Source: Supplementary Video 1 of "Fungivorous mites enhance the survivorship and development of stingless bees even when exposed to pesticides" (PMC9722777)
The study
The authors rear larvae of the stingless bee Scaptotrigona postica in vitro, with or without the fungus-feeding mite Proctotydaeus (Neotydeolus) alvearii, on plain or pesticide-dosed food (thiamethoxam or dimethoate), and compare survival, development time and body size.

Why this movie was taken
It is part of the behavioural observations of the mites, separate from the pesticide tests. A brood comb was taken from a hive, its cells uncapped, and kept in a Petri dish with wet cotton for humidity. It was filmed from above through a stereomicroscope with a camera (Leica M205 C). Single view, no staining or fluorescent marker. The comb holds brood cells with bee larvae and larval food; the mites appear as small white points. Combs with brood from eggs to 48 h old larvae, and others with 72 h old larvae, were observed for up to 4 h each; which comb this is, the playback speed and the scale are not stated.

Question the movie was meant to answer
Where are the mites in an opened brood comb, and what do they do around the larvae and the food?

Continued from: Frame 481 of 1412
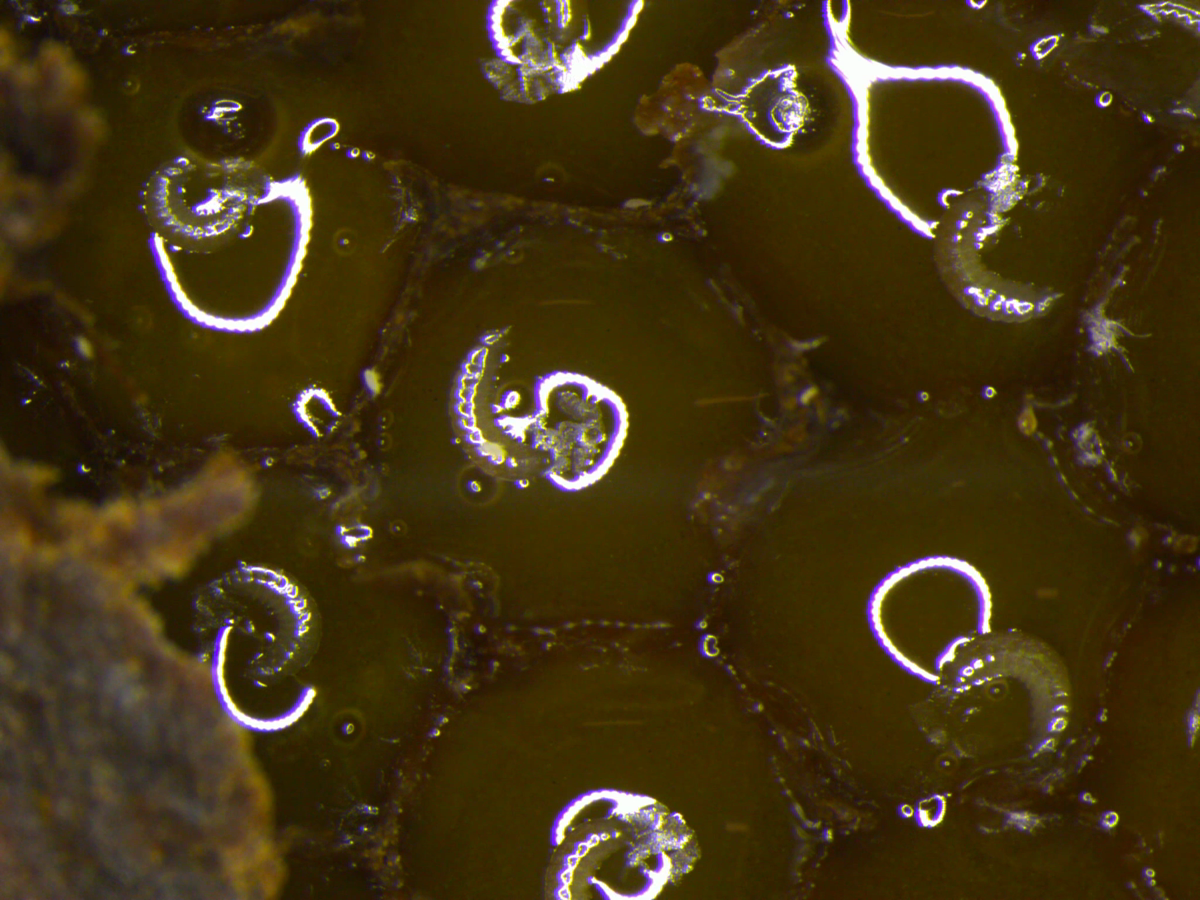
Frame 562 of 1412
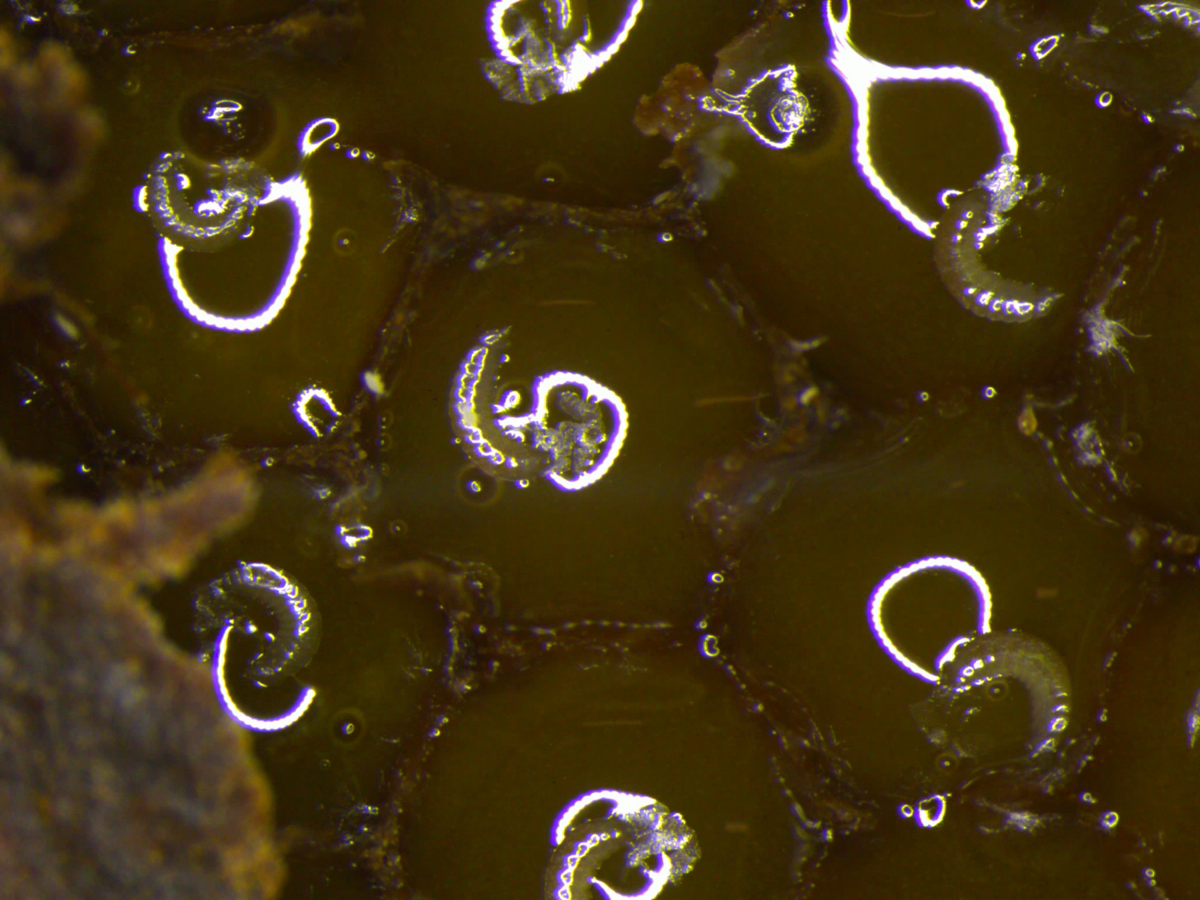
The mite on the central larva keeps using its host as a walkway, advancing in short steps from the end nearest the debris toward mid-body. It moves along the row of segments, with another step late in the interval. This stop-and-go progress could be searching or grazing on a surface film, but no feeding is resolved. The larva holds its curve with no visible flinch or wound, so even prolonged contact provokes no obvious defence.

The bubble-side larva opens its curl slightly and changes how it sits in the food. Around mid-interval, bright menisci begin to form on both flanks of its outer half, and they become prominent later. Contact on both sides suggests that this part of the body has risen or dipped relative to the liquid, probably through body-wall contraction, rather than simply rolled.

The mite on this cell's opposite margin retraces its path, now about a body length back toward where it first appeared. The rim mite instead keeps going and reaches the wax corner at the end of the rim, while the one on the shared partition turns slightly without travelling. Out-and-back walking fits local searching of the wall better than passage through the comb.

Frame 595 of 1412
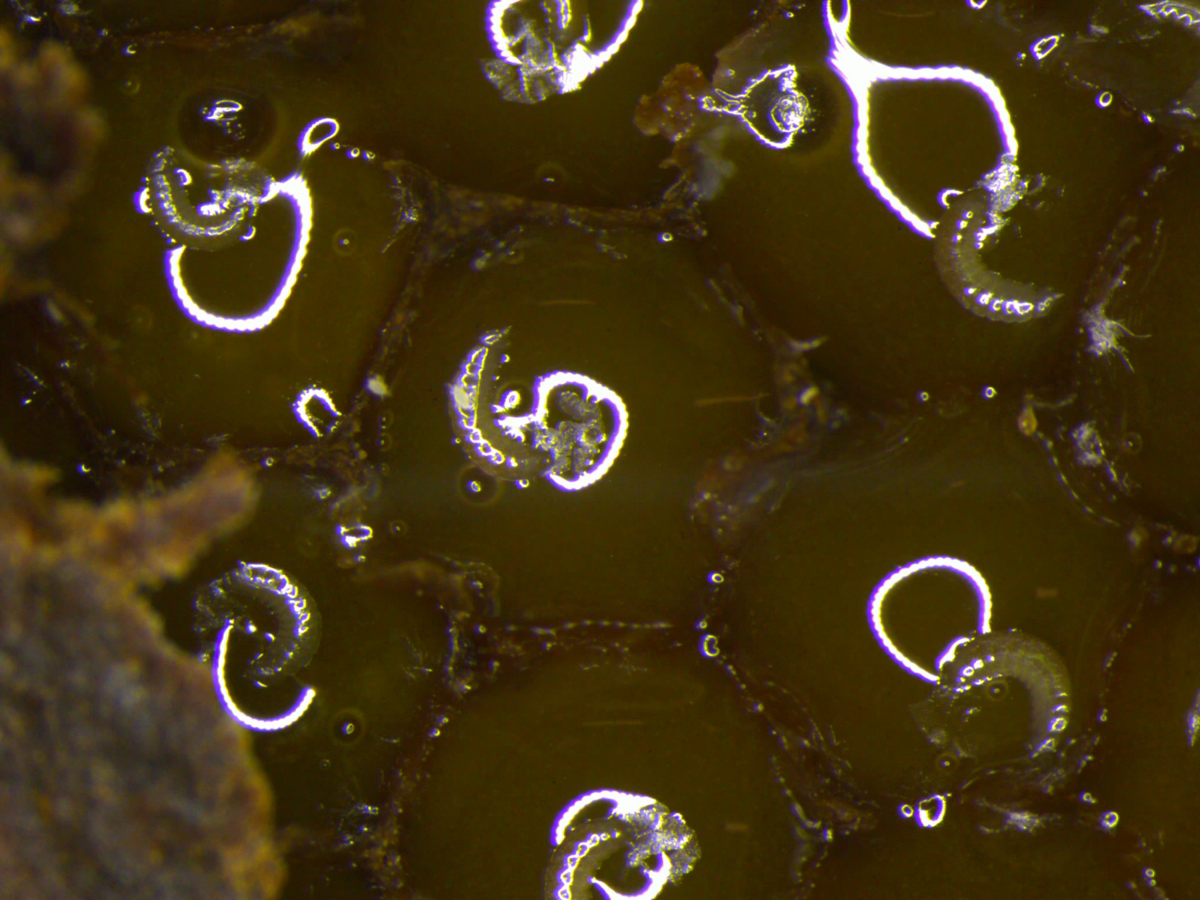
The mite on the central larva keeps exploring its host, moving past mid-body toward the end away from the debris. It advances little at first, then takes a clearer step late in the interval and ends on the outer flank, where its pale body stands out beside the segment reflections. It has now used much of the larva's length as a path without stopping long at one site, which favours searching or brief grazing of surface films over attachment to feed on the larva. Mouthparts remain unresolved, and the larva shows no visible flinch.

The bubble-side larva opens its curl a little further as its outer end straightens. The large meniscus edge beside its flank shifts early, then settles, so a small roll or change in immersion, probably from body-wall contraction, has moved the line where the food wets the cuticle.

The mite on the opposite margin continues back to the upper end of the stretch where it first came into view and grows dim, as it did when it emerged, so it is probably sinking into the same recess in the wall. The mite on the shared partition swings its body across the wall. The rim mite is now only a sliver against the wax corner.

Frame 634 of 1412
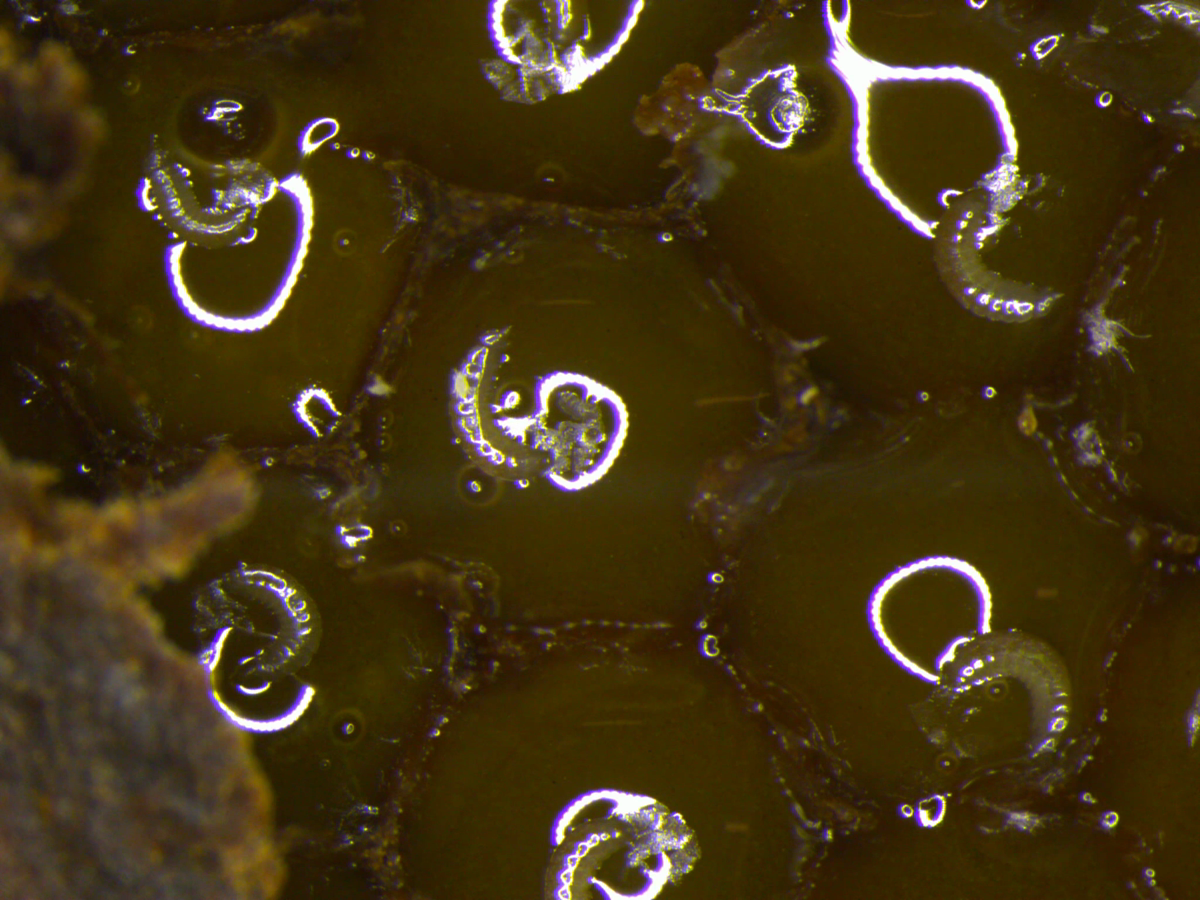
The larva in the cell below the bubble-side one has another bout of activity, like the one near the start of the movie. Early in the interval a bright arc of liquid swells again beside its free end and persists. Late on, its segment reflections rearrange and the meniscus beside its crumpled material is distorted. Body-wall contraction has probably flexed that end, then rolled or re-seated the trunk. No mite is visible on it in either bout, so the movement looks spontaneous.

The bubble-side larva opens further as its outer end straightens away from the debris. Reflections within its curve shrink and the liquid link beside the debris narrows, so the flexion is again redrawing where food wets the cuticle.

The mite on the central larva stops on the outer flank, with only slight shifts: grazing, resting or probing the cuticle are all possible, but the mouthparts are unresolved. The larva keeps its posture. The mite on the shared partition turns slightly without travelling, and the one on the opposite margin fades to a trace at the recess from which it came.

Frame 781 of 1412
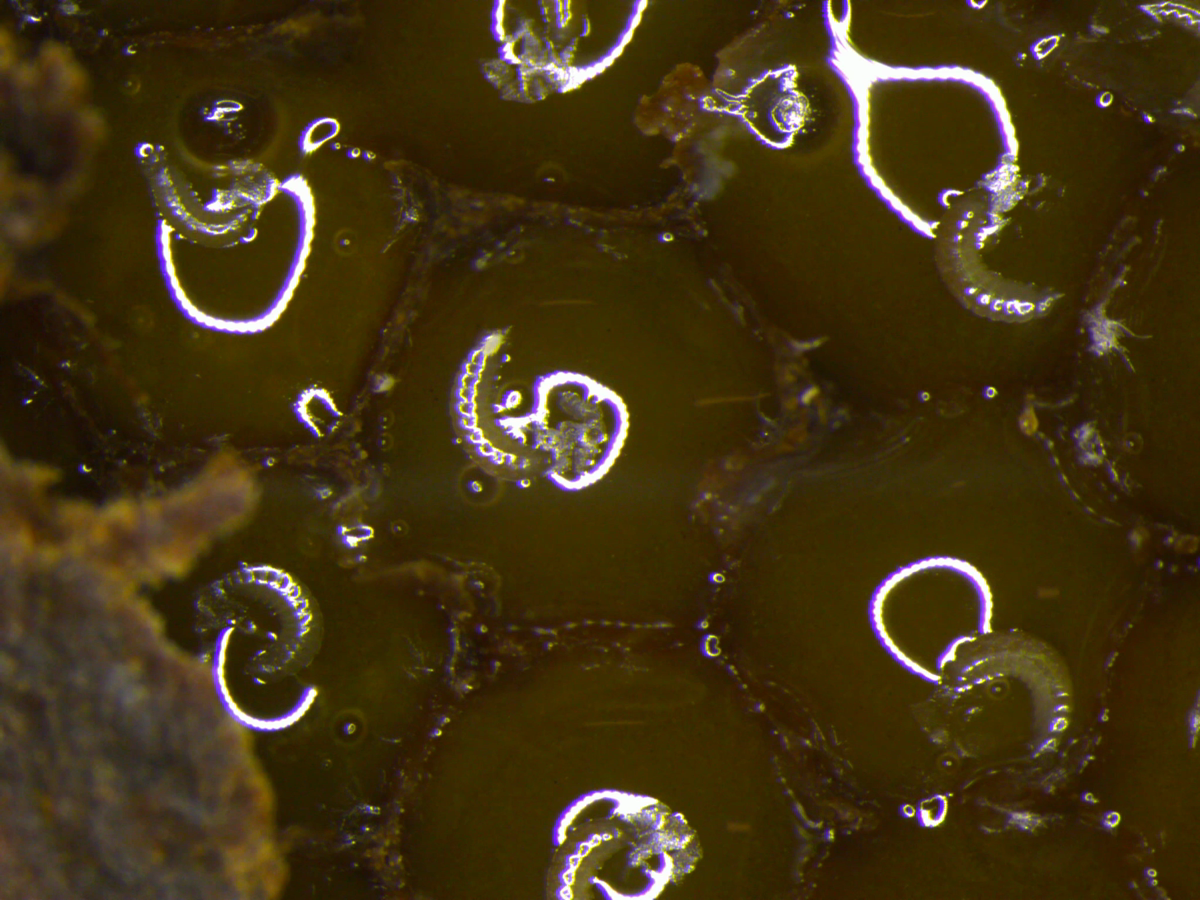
The mite on the central larva ends its pause and walks to the end farthest from the debris, so it has now covered almost the whole host. It first moves from the outer flank onto the row of segments, travels fastest in the middle of the interval, then slows near the tip. The cuticle it crossed shows an unbroken chain of segment reflections, with no visible wound, and the larva keeps its curve. The mite's departure from its stopping site favours searching or brief surface grazing over attachment to feed on the larva, although its mouthparts are unresolved.

The bubble-side larva straightens its outer end further. Its outer-flank meniscus merges into the large food edge before mid-interval, and a ring later forms at its tip, probably liquid or a bubble where the tip meets the surface.

The larva below loses the small arc inside its curve early, then its segments stand out more clearly, suggesting another slight roll or rise. The mite on the shared partition only turns or shifts slightly.

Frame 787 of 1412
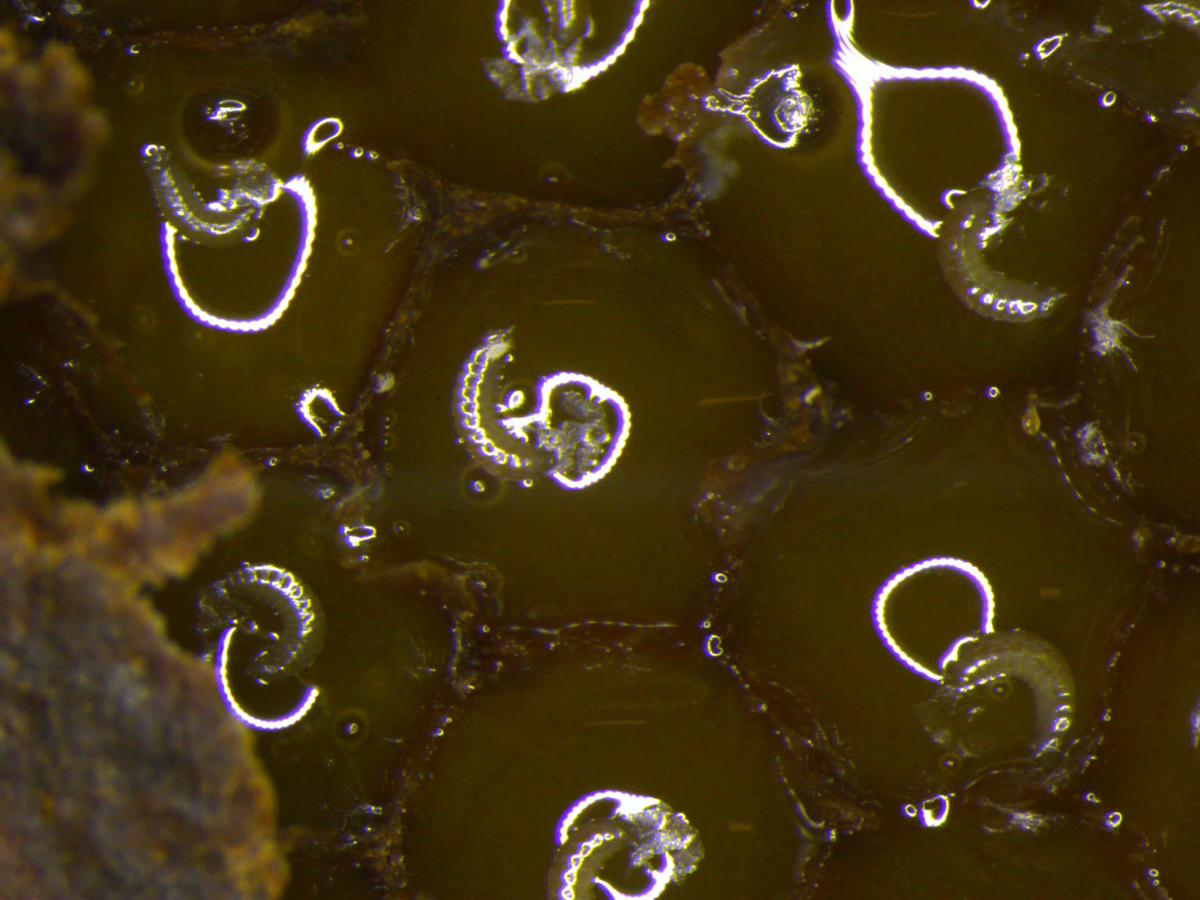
The mite on the central larva turns at the end of its walkway: its body swings from along the larva to pointing off the inner side, still close to the end farthest from the debris. Its walk has paused where the larva runs out, and it could be probing, grazing or resting. Its host shows no visible flinch, and the mite on the shared partition does not clearly move.

The bubble-side larva keeps its open posture, but its wetting changes a little. The reflections along its segments break into more separate points, the bright patch within its curve shrinks, and the ring at its outer tip becomes smaller and less complete. The whole comb shifts sideways at the same time, by about a tenth of a mite's length, so a jolt could have disturbed the film. A slight larval flexion or roll is also possible. The shrinking ring supports liquid or a bubble at the tip. Feeding remains possible, but no mouthparts are visible.

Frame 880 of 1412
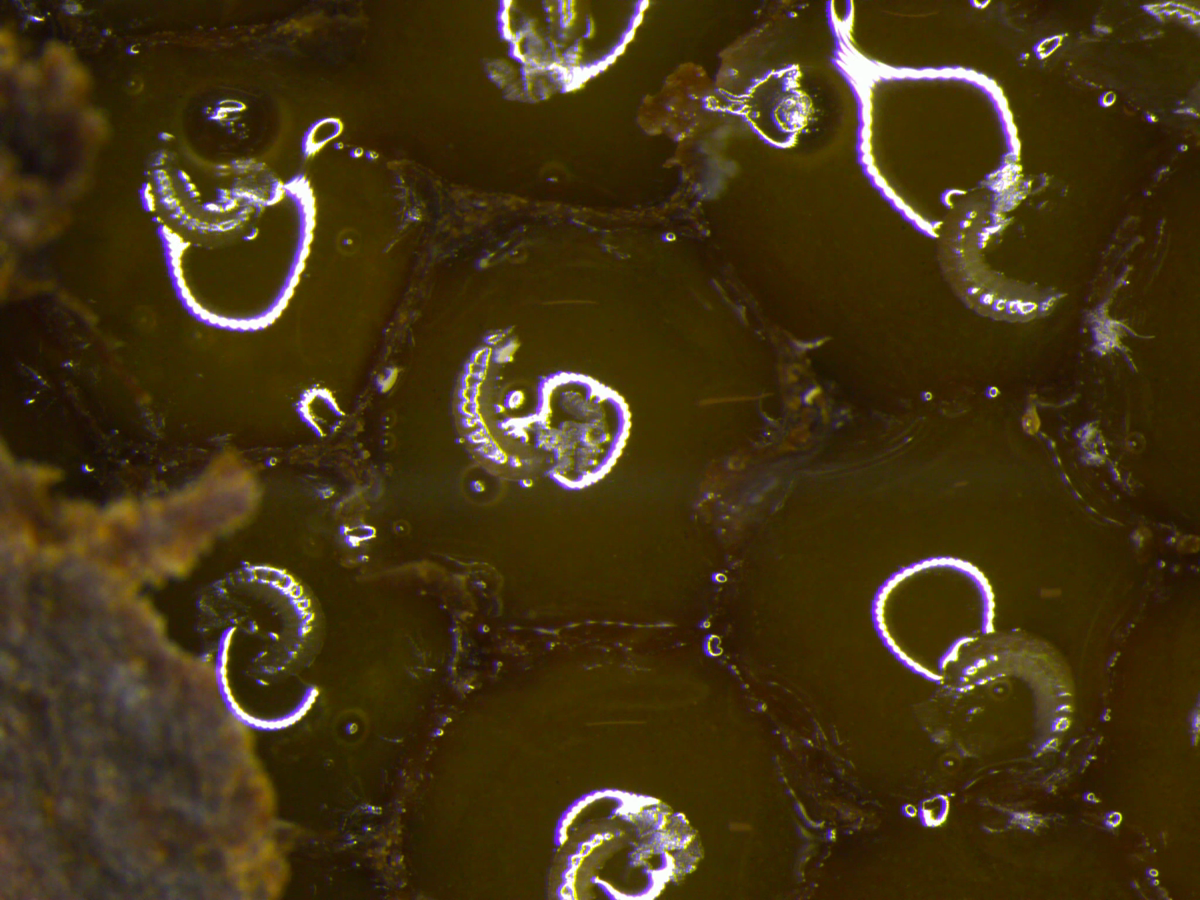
The bubble-side larva again changes how it sits in the food, repeating the two-sided wetting seen around frame 562. Early on it holds its posture, with slight changes along its segments. From about mid-interval the ring at its outer tip breaks up, the tip draws in slightly, and bright menisci build along both flanks of the outer half. The large food edge also bends toward the body. This recurrence suggests repeated rising or dipping driven by body-wall contraction, perhaps linked to feeding or breathing, though neither is visible.

The central larva also changes subtly: from about mid-interval, its beaded segment reflections near the debris join into a smoother line along the inner side. A slight roll or stretch, or a shift in its surface film, could do this. A similar smoothing appeared around frames 121–181, before any mite had mounted it, and the mite now sits at the far end, so a response to the mite is unlikely. The larva does not pull away.

The mite on the shared partition lies along the wall again. Its slow pivoting since about frame 560 has carried its body axis round across the wall and back into line, so it has probably turned about, though it has hardly travelled.

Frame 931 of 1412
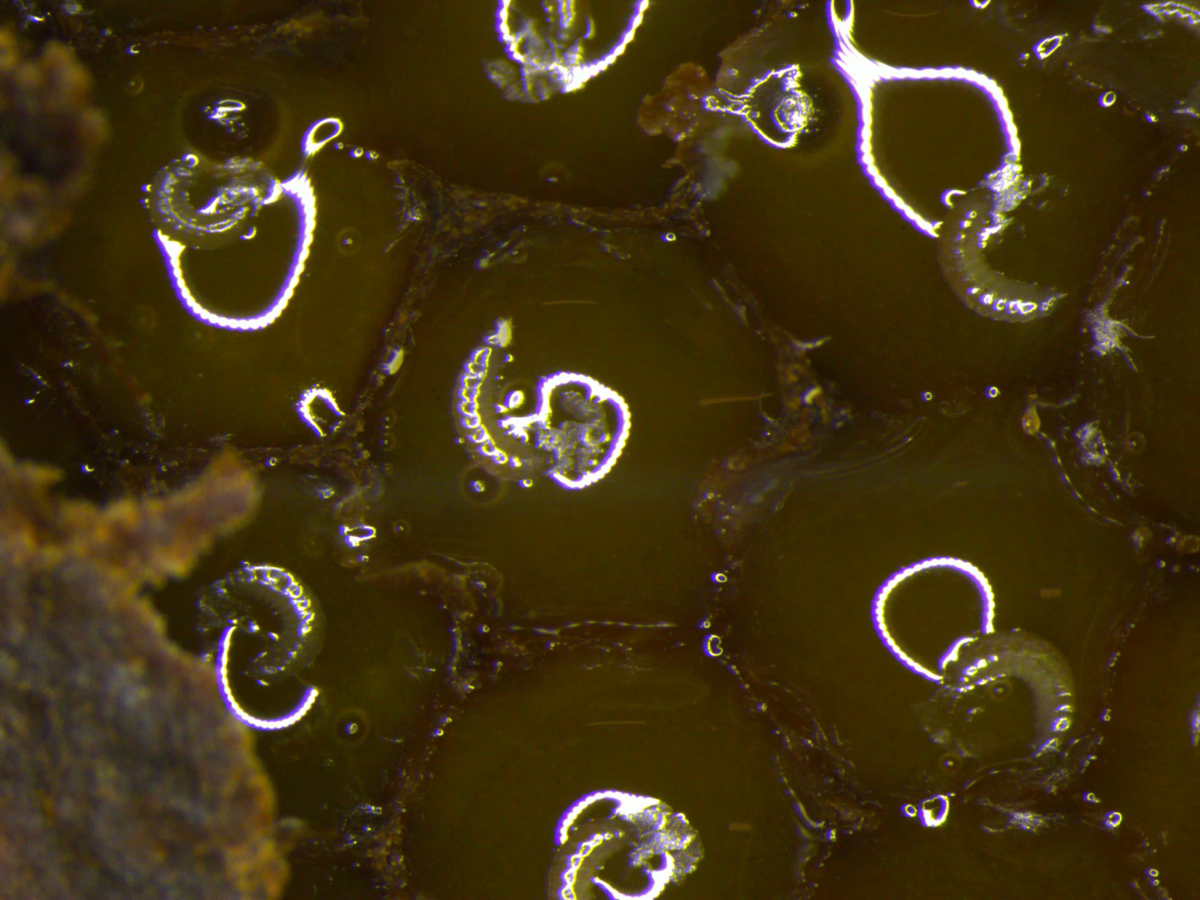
The bubble-side larva reverses its opening and curls tightly again. Bright menisci along its outer flank shrink to small spots early on, then the outer end bends inward until it lies just below the air bubble, with a ring of liquid at its tip by the end. The other end stays by the debris. This return to a tight C supports repeated body-wall flexion, with shortening along the inner curve, and shows the two-sided wetting was a passing state of immersion. Why it flexes is still unclear, since no feeding is resolved.

On the central larva, the mite moves from beside the end onto its very tip by mid-interval, then only turns or shifts slightly, its legs spread around it. Surrounded by food, it has probably run out of walkway and is probing or grazing there. Its host keeps its curve, with no visible defence.

The mite on the shared partition resumes walking after its turn, about half a body length back along the wall it had come down. Turning round instead of crossing the comb suits searching of one stretch of wall. Beside the lower larva's cell, a dim pale body, probably another mite, comes out from under the out-of-focus flap.

